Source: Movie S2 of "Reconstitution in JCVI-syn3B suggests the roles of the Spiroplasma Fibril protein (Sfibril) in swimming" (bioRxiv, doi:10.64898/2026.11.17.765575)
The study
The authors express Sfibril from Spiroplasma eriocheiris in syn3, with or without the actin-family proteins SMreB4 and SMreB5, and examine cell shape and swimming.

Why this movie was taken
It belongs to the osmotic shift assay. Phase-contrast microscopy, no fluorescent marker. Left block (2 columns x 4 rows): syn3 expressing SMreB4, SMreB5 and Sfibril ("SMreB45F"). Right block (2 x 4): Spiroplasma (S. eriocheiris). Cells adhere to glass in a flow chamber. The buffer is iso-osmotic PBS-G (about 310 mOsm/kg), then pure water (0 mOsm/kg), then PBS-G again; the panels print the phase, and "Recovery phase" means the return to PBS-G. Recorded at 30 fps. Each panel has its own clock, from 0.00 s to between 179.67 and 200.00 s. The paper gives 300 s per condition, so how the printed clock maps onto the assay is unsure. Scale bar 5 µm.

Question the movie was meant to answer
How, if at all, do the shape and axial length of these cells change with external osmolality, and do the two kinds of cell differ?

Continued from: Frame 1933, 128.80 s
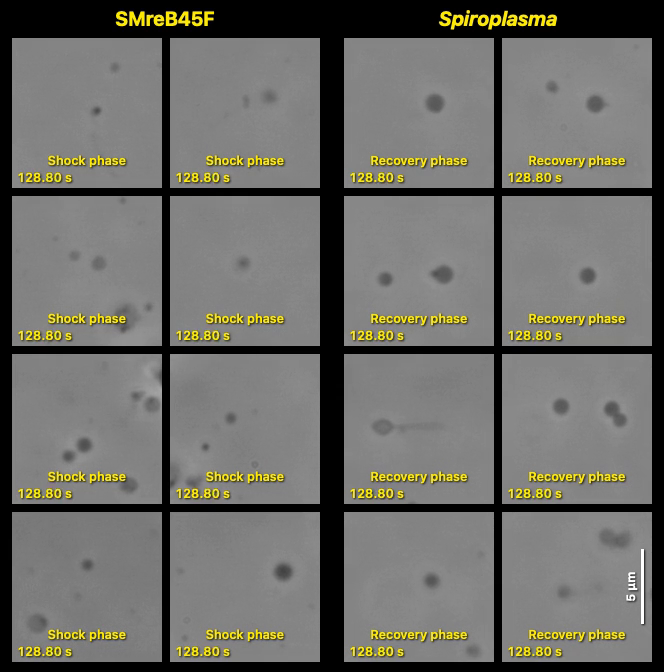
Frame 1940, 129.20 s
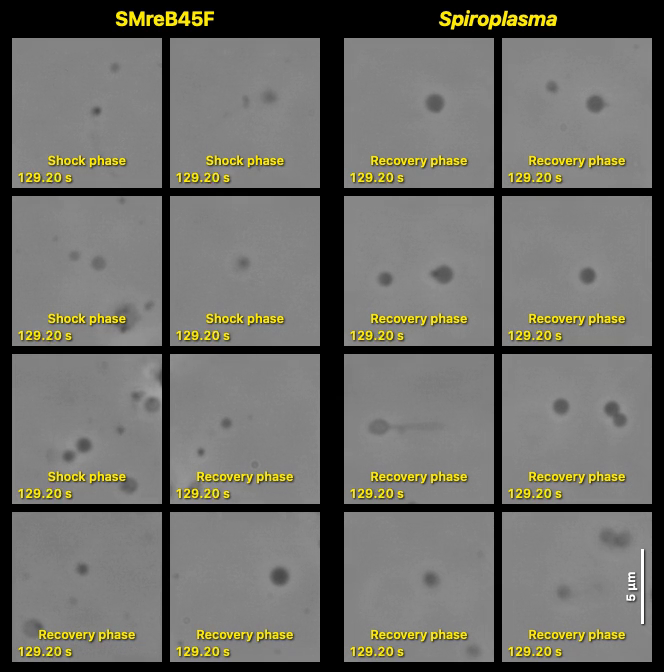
Three SMreB45F panels are now labelled as back in PBS-G, but their cells stay rounded, with no rod or filament re-forming. Cells in all three panels jump together by about 0.4 µm while small optical rings stay fixed, as most Spiroplasma fields did at their own relabelling. The recording was therefore probably interrupted here, and this is not migration or drag; how long the cells spent in water is unknown. Restored osmolality should draw water out and lower membrane tension, yet the large sphere in the bottom row stays about 1.1 µm across and the separate third-row spheres keep their spacing. So soon after the label, this cannot distinguish lost cytoskeletal order from slow recovery or buffer that has not fully arrived.

In Spiroplasma, the lysed third-row body moves another 0.2–0.3 µm away while its tail's far end stays put. The pull-out has slowed sharply, probably because the slack in the tail is used up and further travel must stretch it; this does not show that the tether has reached its limit. The dark spheres remain compact, and no helix returns.

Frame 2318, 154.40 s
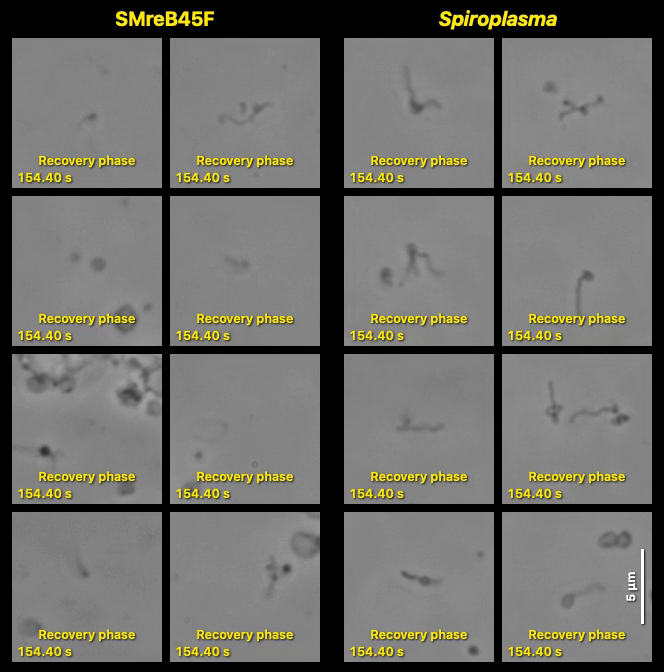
Return to PBS-G now reverses the rounding in most cells of both kinds. As water leaves, each sphere loses volume but keeps its membrane, and the surplus probably becomes thin tubes. Counted from each panel's label, tails first appear after roughly 10–17 s in both kinds. In Spiroplasma, the bottom-left sphere shows a tail by 131.60 s, becomes a wavy filament of 3.7 µm by 137.60 s and 4.5 µm by 140.00 s, then bunches to about 2.9 µm around a small bead. Other spheres unfold into several wavy arms, probably because ribbons survived inside.

SMreB45F cells follow from about 140 s. The upper filament spans over 5 µm at 147.20 s, against 3.9 µm before the shock, then settles near 3.7 µm. The small wavy cell reopens as a faint thread roughly 4–5 µm long, against its earlier span of 1.7 µm, without its former crests. Such overshoot favours surplus membrane over restored cytoskeleton as the source of length. In the third row, two spheres are replaced by one larger one across a break at 130.80 s, so merging was not seen; it shrinks from 1.2 to 0.9 µm and darkens as tails emerge between 146.00 and 154.40 s. The second-row left pair, relabelled last at about 134 s, stays round.

The third-row Spiroplasma ghost is pulled past the panel edge, over 6.5 µm, by 132.40 s and recoils to a wavy thread at 136.40 s, so its tail is elastic. Both ghosts' threads could hold leftover ribbon.

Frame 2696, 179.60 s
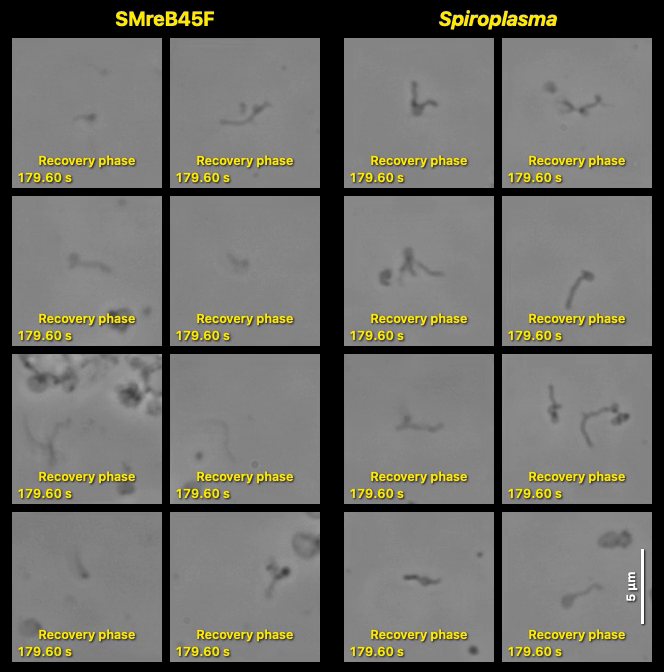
Recovery continues in PBS-G, and late responders show that staying round did not mean a cell was dead. In SMreB45F, the pale second-row pair stays spherical until 167.20 s, then forms a tadpole-like body by 171.20 s, about 3 µm long at 179.60 s, so its membrane can still respond osmotically. Its delay of over 30 s after relabelling matches the roughly 30 s this panel took to collapse in water, so slow solution exchange there probably explains both. The third-row left cell changes faster: between 154.40 and 158.80 s its dark sphere gives way to thin forked arms. Water loss probably leaves surplus membrane that is drawn into tubes, with or without Sfibril guiding them. The branching argues against clean restoration of the original filament. The former small wavy cell swings into a right-angled thread without regaining its crests.

In Spiroplasma, the bottom-left cell loses its bead by 158.80 s and keeps a zigzag of about 2.5 µm, consistent with a surviving ribbon. Other cells mostly swing or bend their arms with little further lengthening. The bottom-right ghost's head crumples, so its membrane may have resealed enough to lose water, or it may simply be collapsing.

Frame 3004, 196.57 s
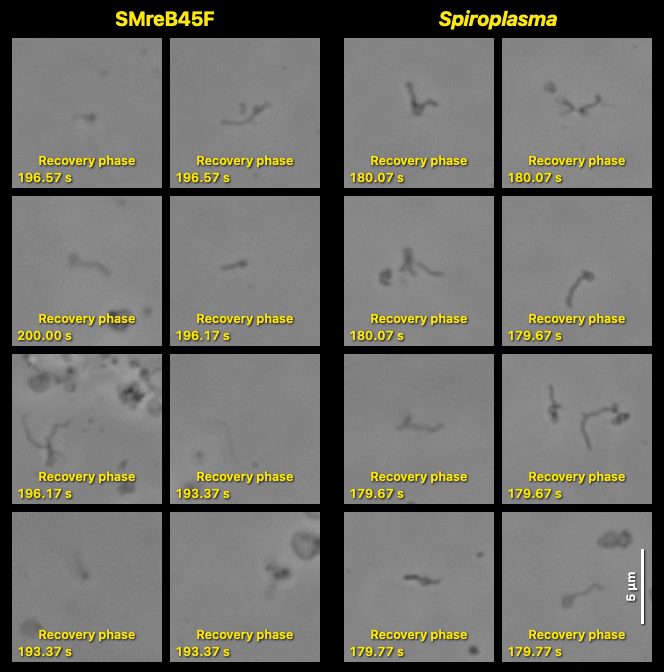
Recovery has probably reached a plateau in SMreB45F, which keeps its regained length in PBS-G: the upper-row filament stays near 3.6 µm, close to its 3.9 µm before the shock, and the second-row tadpole-like cell near 3 µm until 200.00 s. Most of the surplus membrane had therefore probably been drawn into tubes earlier. The second-row right cell abruptly becomes a dark, knobbed rod of about 1.7 µm between 193.20 and 196.17 s, probably by swinging into the focal plane rather than regrowing. In the third row, the forked cell sharpens along with nearby particles, so refocusing explains its darker arms. They are wavy and meet at a junction, reinforcing the view that the original filament was not restored, although I cannot exclude overlapping cells or say whether Sfibril shapes them.

Spiroplasma's stillness carries no information, because its recordings stop at 179.67–180.07 s and hold their last image. Overall, both kinds shortened and rounded in water and then re-elongated to varying degrees, with Spiroplasma recovering more visibly wavy bodies. Later recovery, and any return of swimming, remain untested here.

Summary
Wall-less cells set their shape by balancing the cytoskeleton against membrane tension. In PBS-G, flow repeatedly drew tethered cells out along one axis, one Spiroplasma cell to at least 8.4 µm (7.20 s), and they swung free when it stopped. Spiroplasma kept its fine helical pitch throughout; handedness switching plausibly added bends but could not be isolated. SMreB45F cells were variable rods and filaments, one about 7.5 µm long (21.60 s).

Water was labelled at about 60 s in Spiroplasma and 65–67 s in SMreB45F. Between about 71 and 79 s nearly all cells began to bead and shorten, probably because swelling made their thin tubes unstable. Beads merged, and most cells were round by 102.40 s. Several bodies paled, probably by lysis.

PBS-G was labelled at about 120 s in Spiroplasma and 129–134 s in SMreB45F. Most fields jump at that label, so time was probably skipped there. Tails and wavy arms then grew from the spheres, from 131.60 s in Spiroplasma and about 140 s in SMreB45F. Water loss probably left surplus membrane that formed tubes, perhaps guided by surviving cytoskeleton.

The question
Both kinds lose axial length and round up in water, then re-elongate in PBS-G. A Spiroplasma cell of at least 6.8 µm (69.20 s) fell to about 3.2 µm (78.80 s) and 1.1 µm (102.40 s), then leaked; its neighbour, about 5 µm before, regained about 2.6 µm with a zigzag. The long SMreB45F filament became one sphere and ended as a short beaded cluster, whereas an upper-row filament regained 3.6 of 3.9 µm and a second-row cell about 3 µm.

The movie answers the shape question clearly in direction (69.20, 128.80 and 154.40–196.57 s). It answers the comparison only partly. Counted from each panel's label, delays to collapse (roughly 8–17 s) and to first tails (roughly 10–17 s) overlap between the two kinds, except in one slow SMreB45F panel, so the later SMreB45F response mostly reflects its later labels. Spiroplasma recovered wavier bodies, but cells are few and overlap or defocus. No syn3 lacking Sfibril is shown here; in the companion movie one syn3 cell and one SMreB45 cell stay round and pale in PBS-G while an Sfibril-only cell grows a thin tail, one cell each.

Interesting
1. Slenderness may protect against osmotic lysis. A 7.5 µm tube, if about 0.2 µm wide, has slightly more membrane area than the 1.1 µm sphere at 128.80 s, so the cell could swell about threefold without stretching its membrane. Moderately sure; width is near the resolution limit. Test with membrane dye and volume measurements across cells of different slenderness.

2. Recovery can overshoot. The small wavy SMreB45F cell, 1.7 µm in span before the shock, returned as a smooth, faint thread of 4–5 µm (154.40 s), and an upper-row filament briefly exceeded 5 µm (147.20 s). Length may come back as bare membrane tube without cytoskeletal order. Fairly sure of the lengths, less of the content; paled Spiroplasma cells keep wavy threads too (179.77 s), which may or may not hold ribbon. Test with labelled Fibril plus a leakage marker, or cryo-electron tomography.

3. Staggered collapse probably reports solution exchange. Panels relabelled together collapse together, and the one rod that held until about 98 s shares its panel with a body that pales at that moment and with the slowest recovery, over 30 s after its label in both directions. Fairly sure; cytoskeletal content could still add differences. Test with a tracer dye, graded Sfibril expression and syn3 controls.

